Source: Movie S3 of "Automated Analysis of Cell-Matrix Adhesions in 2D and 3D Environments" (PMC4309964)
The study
The authors build an automated image-analysis platform (PAASTA, in MATLAB) that segments and tracks cell-matrix adhesions, the sites where a cell is physically linked to the extracellular matrix. They check it against manual tracking on flat fibronectin-coated glass and then apply it to cells inside 3D matrices.

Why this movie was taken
It is an example of the 3D time-lapse data. A U2OS cell is embedded in a 2 mg/mL type I collagen gel, at least 100 µm from the coverslip. It expresses GFP-paxillin at very low level from a truncated CMV promoter (Spec-paxillin). Paxillin is an adhesion protein, so brighter signal (greyscale) marks where it is concentrated; the collagen is not labelled. Single panel showing a protrusion of the cell. Spinning disk confocal, 40× objective, z-interval 0.5 µm; whether the frames are single planes or projections is not stated. Images 1 min apart, 15 time points according to the legend (the file has 16 frames). No clock or scale bar.

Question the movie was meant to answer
How do the paxillin-marked adhesions and the protrusion that contains them behave over time in a 3D collagen matrix?

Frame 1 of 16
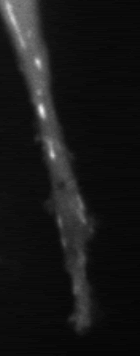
A U2OS osteosarcoma cell is reaching into a collagen gel with one long, tapering protrusion, which widens toward what is presumably the cell body and ends in a thin, irregular tip. Actin polymerization normally extends such a process, while integrins grip collagen fibrils and connect them, through adaptors such as paxillin, to contractile actomyosin. In other work, adhesions that bear load grow and elongate along the direction of pull, and their turnover lets a protrusion advance or withdraw.

GFP-paxillin here is divided between a diffuse cytosolic pool, which fills the protrusion and reveals its outline, and discrete adhesions where it is concentrated. The strongest adhesions sit along the shaft, well behind the tip: a long streak near the base and several short, bright plaques. Nearly all are elongated along the protrusion's axis, as expected if the cell pulls lengthwise on aligned fibrils, though neither force nor collagen is visible. Farther out, thinner streaks line both edges where the process broadens, and small lateral bumps probably mark local membrane activity. The tip has no comparably bright plaque, so its attachments may be young, small or out of focus. One frame cannot show whether it is advancing or retracting; the series will test that against adhesion lifetime and movement.

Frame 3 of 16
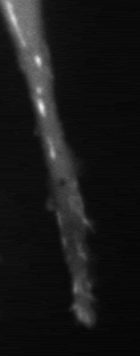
The protrusion is remodelling its tip while its shaft stays anchored. Over these two minutes the tip draws back slightly, mostly in the first minute, and becomes a blunter, brighter lobe angled to one side. Local actin-driven ruffling, with paxillin-containing cytoplasm packing into a shorter, thicker end, could produce this; tilting into focus is another explanation. Just behind the tip, GFP-paxillin condenses into a short streak along one edge, probably a young adhesion forming or strengthening.

Farther back, a broad lateral bump gives way to a thin spike continuing from an edge streak, perhaps membrane left attached to a fibril as the rest withdraws.

The shaft plaques all persist, so their lifetimes exceed this interval. A small spot between two of them gains paxillin, while the most distal bright plaque dims a little. The plaques creep slightly toward the cell body, which fits contractile pull on a compliant gel, but sample drift is not excluded.

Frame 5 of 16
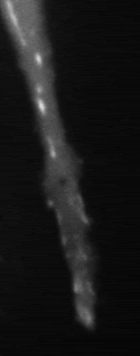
The protrusion has stopped withdrawing and is now active mainly along its flanks. Its middle segment swells on both sides between frames 4 and 5, with low lobes filled by the diffuse paxillin pool. Local actin-driven ruffling, or cytoplasm pushed outward by contraction, could cause this; the smooth outlines don't separate the two, and membrane moving into focus could contribute. Beside the swelling, a faint side bump condenses into a compact paxillin spot, possibly a nascent adhesion on a fibril, while the thin spike opposite shortens into the edge streak, as expected of a withdrawing membrane tether.

The tip loses its small side point and smooths into a tapered lobe, with almost no net advance. The streak just behind it gains more paxillin in the first minute and gives a little back in the second, so it is strengthening unsteadily and its maturation remains uncertain.

The shaft plaques keep their shape and very nearly their spacing, still creeping only slightly toward the cell body. Membrane reshaping within a minute therefore doesn't require these anchors to disassemble.

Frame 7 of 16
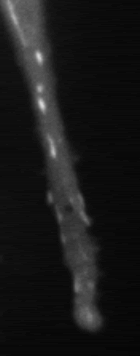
The protrusion seems to be shifting volume from its middle toward its end. The mid-segment flank lobes collapse within the first minute, leaving only small remnants, as the segment closer to the tip broadens; by the second minute the tip has rounded into a smooth bulb with little net advance. A small paxillin-excluding body, probably a vesicle or vacuole, moves tipward too, faster in the first minute than the second. Contraction pushing cytoplasm forward could explain all three, and the smooth bulb suggests pressure more than spiky actin growth. Microtubule transport of the vesicle, local ruffling or focus change remain possible.

The adhesions do not follow this flow. Shaft plaques go on creeping slowly the other way, toward the cell body, and the most distal one regains paxillin, so its earlier dimming was not disassembly. The compact flank spot elongates along the edge and creeps faster than they do, as expected of a nascent adhesion coming under load. The streak behind the tip stays put while the tip swells, supporting a real attachment there, although it loses some of its paxillin; a weaker spot faces it on the opposite edge.

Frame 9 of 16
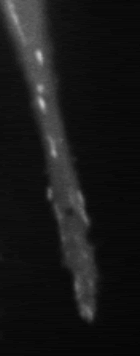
The tip spreads and then collapses: within a minute the bulb flares into a broad, uneven fan, and by the next minute the fan is gone, leaving a narrow, tapered end set back toward the cell body by about a third of the former bulb's width. A splayed edge suggests an actin-driven ruffle more than a rounded bleb, which weakens my earlier preference for pressure. The fan probably failed to secure lasting adhesions and was withdrawn, though no bound fibril or actin is visible and it could partly have rotated out of focus. A paxillin-rich core remains at the tip, perhaps packed cytoplasm or a weak attachment.

Behind it, the edge streak persists through both phases but grows fainter and more diffuse, so it isn't clearly maturing. The compact flank spot creeps toward the cell body more than the shaft plaques do, as expected if contraction pulls on a compliant fibril or the adhesion slides. The shaft plaques endure; the most distal dims again, which so far looks like fluctuation rather than disassembly. The vesicle-like body barely advances.

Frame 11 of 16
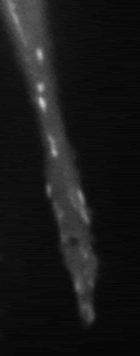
The protrusion now holds its length while it moves cargo along its interior and reinforces attachments along its flanks. The vesicle-like body, presumably the same one, runs tipward in the first minute and then stops, while the tip barely extends and the segment behind the vesicle widens slightly rather than being squeezed. Stop-and-go travel without matching bulk displacement favours motor-driven transport, probably on microtubules, and weakens my earlier idea that contraction-driven flow carried it. Neither motors nor microtubules are labelled.

The long streak on the flank gains paxillin, then sharpens into two aligned segments, consistent with adhesion strengthening under tension, although refocusing could contribute. Behind the tip, the faded edge streak condenses into a compact spot, so its earlier fading was not disassembly. The opposite flank spot narrows and keeps creeping toward the cell body, now several times farther than any shaft plaque does. Those plaques persist, and the distal one brightens again, supporting fluctuation in paxillin content or focus rather than turnover.

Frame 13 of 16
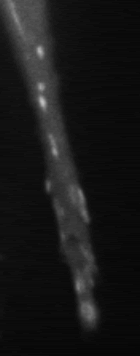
The protrusion again rounds up its tip while the segment just behind it slims. Over the first minute the tip stays tapered and a flank bulge draws out into a short point; by the next minute that point has withdrawn, the flanks have narrowed, and the tip has swollen into a smooth, brighter bulb that reaches slightly farther out. Contraction squeezing cytoplasm forward could link these changes, as could local actin-driven swelling or refocusing. The bulb's paxillin signal is broad, so it more likely reflects thicker cytoplasm than a new adhesion.

The compact spot behind the tip gains paxillin and sharpens without moving forward, which strengthens the case for a maturing attachment there. The vesicle-like body stays put and loses contrast, probably by leaving focus or changing shape, so its transport has paused even as the tip fills.

The long flank streak and shaft plaques persist, while the opposite flank spot still creeps toward the cell body. The adhesions thus outlast another cycle of tip remodelling.

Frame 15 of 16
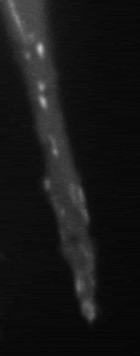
The protrusion repeats its spread-and-collapse cycle at the tip while paxillin builds up at adhesions near its base. In the first minute the bulb puts out a dim, wide skirt; by the next the skirt is gone and the tip has drawn back slightly into a point with a faint trailing thread. As with the earlier fan, this suggests an exploratory ruffle that failed to anchor, the thread perhaps being a retraction fibre still stuck to collagen.

Near the base, a small spot beside the plaque closest to the cell body sharpens over both minutes, probably a new adhesion well behind the tip; a second faint spot joins it beside the end of the base streak, and the plaque brightens and lengthens. Most distal adhesions weaken: the long flank streak fades and splits into parallel strands, a short streak on the opposite edge beside the vesicle-like body nearly vanishes, and the spot behind the tip holds briefly, then dims, so its maturation is again uncertain. Below the flank spot, however, a diffuse inner patch condenses into a discrete spot, possibly another young adhesion. A tilt in focus could produce much of this base-to-tip contrast, so I wouldn't call it disassembly. The vesicle-like body stays in place, while the base plaque keeps creeping toward the cell body.

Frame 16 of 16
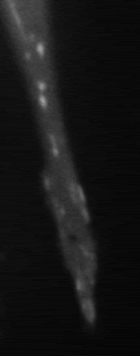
The protrusion slims along its shaft and puts out a low lobe around the compact flank spot, while its tip stays tapered, with a dim fringe but no clear advance. Contraction shifting cytoplasm, or local actin-driven ruffling, could explain the lobe, and a small focus change could contribute. The flank spot dims as the membrane swells around it.

The most distal shaft plaque straightens into a line along the protrusion's axis without moving, consistent with tension on its attachment. The long flank streak regains paxillin as aligned strands, so its earlier fading was not disassembly. The plaque nearest the cell body loses about a fifth of its brightness, more than the cell as a whole, and the two new spots there persist without strengthening, so last interval's apparent build-up at the base may have been mostly focus. The inner spot below the flank spot persists. The short edge streak beside the vesicle-like body can no longer be made out, a candidate for disassembly, though it had faded and recovered before. The spot behind the tip dims only about as much as the whole cell does, so it persists. The vesicle-like body regains contrast in place, so it never left.

Across the series, long-lived shaft adhesions persist while the tip and flanks remodel within minutes, without lasting extension.

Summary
The protrusion keeps adhesions along its shaft, probably anchoring it in the collagen gel, while its tip and flanks keep remodelling. Paxillin-marked plaques and edge streaks lie mostly along the protrusion's axis, as expected where integrins link fibrils to contractile actomyosin, though actin, force and collagen are not visible. From 0 to 2 min the tip withdrew slightly; by 4 min the mid-segment had swollen and a compact flank adhesion had formed. The tip rounded into a bulb by 6 min, fanned out at about 7 and collapsed by 8. It rounded again at 12 min, spread at about 13 and had withdrawn to a point by 14. These cycles suggest exploratory ruffles that failed to anchor, and the tip ended slightly behind its starting position. A vesicle-like body moved tipward in steps between about 4 and 9 min, then stopped. The main shaft plaques lasted all 15 min while creeping toward the cell body. Most of the plaques' fading matches that of the cytoplasm around them, as bleaching would produce; the most distal also fluctuated beyond this. The base end slowly broadened, partly because its outline went out of focus.

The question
Partly. The main shaft plaques and the long flank streak persist from frame 1 to frame 16, so their lifetimes exceed 15 min but remain unmeasured because both ends are cut off. Tip and flank membrane turns over within one to two minutes (frames 5 to 9 and 13 to 15) without lasting extension, although the legend calls the protrusion extending. Assembly is visible: one flank adhesion condenses by frame 4 and moves toward the cell body through frame 16, and late spots appear near the base and inside one flank. The spot behind the tip strengthens by frames 4 and 13 to 14 and weakens after each, without moving, which fits the assembly and disassembly that the legend places at the tip, but it never disappears. The best candidate for a loss is a short edge streak gone by frame 16, which had dimmed and recovered earlier. On flat fibronectin, in the paper's U2OS movie, many adhesions vanish within 20 min, so these shaft plaques look long-lived beside them. Focus changes and bleaching limit intensity readings, and one protrusion without labelled collagen cannot show how adhesions control protrusion or matrix movement.

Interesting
First, adhesions move unequally. The plaque nearest the cell body travels about four times as far toward it as the most distal one, so the distance between them grows by about a tenth. The flank spot moves fastest, about twice as fast as that plaque, while the streak opposite and the spot behind the tip stay nearly fixed. Uniform drift cannot explain this (fairly sure); graded contraction, local fibril compliance or sliding might. Fibroblast protrusions in collagen gels pull fibres toward the cell body while they extend and retract, even when the cell does not migrate [PMC2764386], so an unproductive protrusion may still be gathering matrix. Imaging fibrils by reflection while inhibiting myosin II would separate these.

Second, the small spot between two shaft plaques gains paxillin early, then moves less than either neighbour, so the plaque on its tip side closes in on it. Smooth stretching along one shared fibril does not predict this. The two may sit on different fibrils, or the plaque may be sliding or losing its distal end (low confidence). Longer volumetric imaging with a tension sensor would test this.

Third, the vesicle-like body travels tipward as the flank spot moves the opposite way, then stalls. Microtubule transport is likely, and it might deliver membrane or proteases (speculative). Labelled microtubules, endosomal or MT1-MMP markers, and nocodazole would test this.

